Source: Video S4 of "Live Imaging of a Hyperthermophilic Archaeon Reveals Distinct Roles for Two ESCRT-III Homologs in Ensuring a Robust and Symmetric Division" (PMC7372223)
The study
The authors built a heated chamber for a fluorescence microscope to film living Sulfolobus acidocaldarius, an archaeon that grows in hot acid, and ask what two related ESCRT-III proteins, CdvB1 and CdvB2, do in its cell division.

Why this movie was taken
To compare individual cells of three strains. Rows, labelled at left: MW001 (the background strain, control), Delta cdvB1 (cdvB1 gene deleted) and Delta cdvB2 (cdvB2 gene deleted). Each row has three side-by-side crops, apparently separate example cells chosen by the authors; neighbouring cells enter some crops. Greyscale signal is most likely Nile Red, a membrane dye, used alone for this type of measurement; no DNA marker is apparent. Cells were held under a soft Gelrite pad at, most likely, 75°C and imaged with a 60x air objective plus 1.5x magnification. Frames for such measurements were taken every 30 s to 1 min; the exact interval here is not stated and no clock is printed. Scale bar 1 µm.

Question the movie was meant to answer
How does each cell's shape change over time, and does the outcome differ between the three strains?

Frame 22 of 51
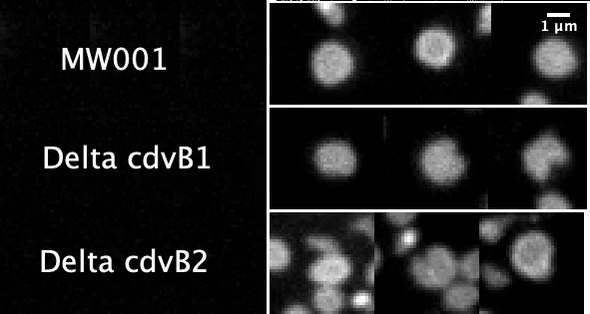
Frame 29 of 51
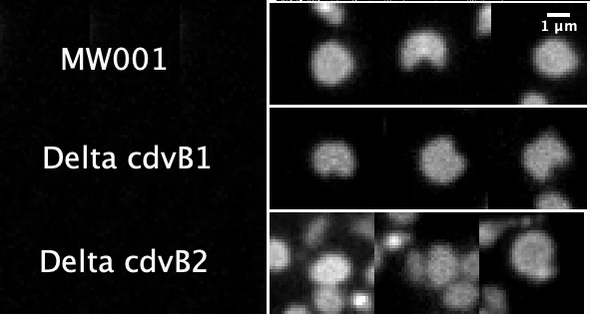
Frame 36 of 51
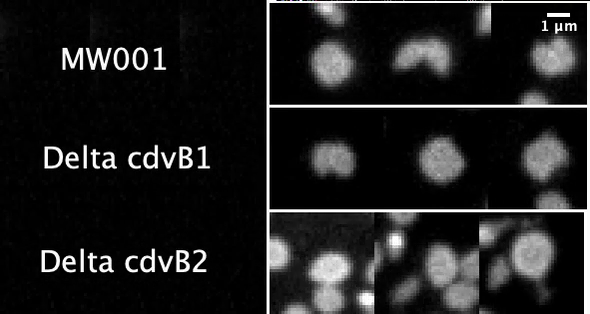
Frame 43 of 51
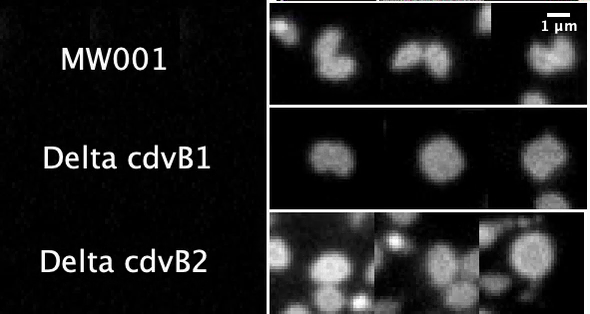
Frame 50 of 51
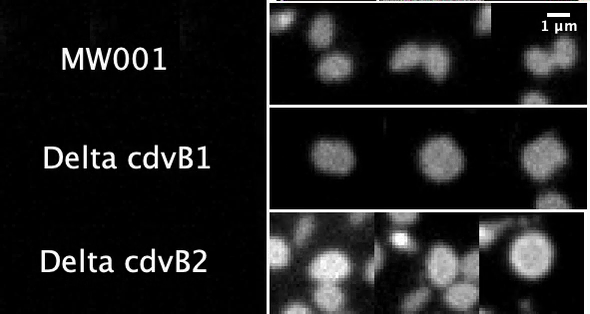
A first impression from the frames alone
A neighbouring cell draws out a long, tapering, apparently beaded membrane tail that persists for about 30 frames. Seen: this neighbour is a compact, blunt body early on. It lengthens slightly around frames 11-12 and 21. From about frame 22 it carries a tapering tail that curves past the featured cell, with one or two faint beads near the tip (clear in 32, 46 and 49). The tail is still there at frame 51, and the notes do not mention it. Established: a thin tube under tension can pearl, and a membrane neck needs scission to be cut. Inference: it could be an uncut neck or remnant of an unequal division, which would suggest that Delta cdvB2 sometimes leaves long unsevered tubes. It could also be a membrane bridge between cells or a shed string of vesicles. The neighbour's own division is not visible, so its origin is unknown.

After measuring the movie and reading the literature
Apparent cell tail is probably several pieces
A beaded tail that one archaeal cell seemed to draw out came into the picture from beyond its edge, and in one of 30 frames its link to the cell vanished while the cell and beads stayed put, so it is more likely small bodies lying together than a stretched membrane tube.

Tests that could not be run come first. The uncropped field was not found, tails were not counted per strain, and there is no label to show what the pieces are. One measurement leans against my reading: when the link vanishes, the neighbour's body gains 2.9 signal units, three times the scatter of other frames.

Cells without CdvB2 divide unequally, leaving small cells and ghosts. A long uncut tube on one of them would suggest that cutting the neck also needs CdvB2. The first reader saw a tapering, beaded tail on one neighbour.

The signal is there: a wedge in 29 of 30 frames from frame 22 to 51, and two beads. The account of it as a tail drawn out by the cell is not borne out. The beads are visible at frames 20-21, before any link. At frame 22 neighbour and beads move down together by 4-5 px while the featured cell stays. The structure came into the crop; its making was not filmed, so it may have existed earlier above the edge.

Nor is it shown to be continuous. In frame 30 the link falls to 6% of its time neighbours; the next lowest of 28 frames is 82%. The beads keep their place and the neighbour moves by about one pixel. What is missing is one compact blob of 0.78 x 0.55 µm, not a thread. It loses 14.9 units, of which the body could have regained at most about a fifth. This is a single frame in a single cell, and the blob then sits in the same spot for 21 frames, so it is held there somehow.

I put 60% on a small body lying against the neighbour beside separate specks, and 25% on a bleb or point of the neighbour itself. The second is strengthened by the paper's own pictures: a teardrop Delta cdvB2 cell holding its point for 29 min (Fig. 3C) and blebs with a bead row on stressed cells (Fig. S1D). Small drifting bodies, the basis of the first, are also reported by the authors (Fig. 3C). An unsevered tube gets 5%: related disruptions leave bridges, but no division is seen here. Vesicle strings are unlikely, because vesicles need CdvB2.

The paper does not mention this neighbour. Nothing new about CdvB2 is established. The claim I keep is narrow: in this one cell, the tail was not seen to be drawn out, and its link was absent in 1 of 30 frames. Cause and identity of the pieces are untested.

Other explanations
1) A bleb or pointed protrusion of the neighbour itself, with or without beads, about 25%. For: the wedge returns to one place; body ROI gains 2.9 units in frame 30; Fig. 3C shows a Delta cdvB2 cell holding a teardrop point at 0, 24 and 29 min, and Fig. S1D shows S-layer-free blebs, including a bead row. Against: it would have to vanish for one frame and re-form unchanged, and only about a fifth of the lost signal shows up in the body.
2) Uncut division neck or unsevered tube, about 5%. For: bridges after ESCRT-III-2 disruption in Saccharolobus islandicus. Against: no division of the neighbour is seen, no thread is resolved, and the link is absent in frame 30. Division failure in Delta cdvB2 is low (Fig. 3E).
3) Local encoding or frame fault at frame 30, leaving a true bleb or tail, about 5%. For: only 1 frame. Against: MW001, Delta cdvB1, featured cell and beads show no matching jump; whole-crop frame difference is ordinary, 12.4.
4) String of secreted vesicles, about 5%. Against: vesicle formation in S. acidocaldarius depends on CdvB2.

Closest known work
Nearest: PMC7372223 (source, opened). Same strain; small drifting cells and ghosts, and beads and blebs on stressed cells (Fig. S1D). What is left as new after this: nothing established; only an unexplained transient link on one cell.
PMC11796394 (passages opened): narrow bridges between daughters in S. islandicus when ESCRT-III-2 is disrupted; different species, electron microscopy.
PMC10017037 (passages opened): CdvB2-rich thin spikes, probably broken bridges, in S. acidocaldarius with altered CdvB2; vesicles need CdvB2. Here CdvB2 is absent.
PMC10117752 (passages opened): review of archaeal vesicles and nanotubes.
PMC8383144 (passages opened): live imaging of S. acidocaldarius; no matching tail in passages read.

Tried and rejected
Template matching to find the uncropped field: failed, no positive control. First bead measure contaminated by the white border; redone. Core values for frames 1-21 in a check include the neighbour's edge before it shifted and are not used. Featured-cell drift as cause of the shift: rejected. Whole-frame fault at frame 30: no sign elsewhere. Strain comparison of tails: not achieved.

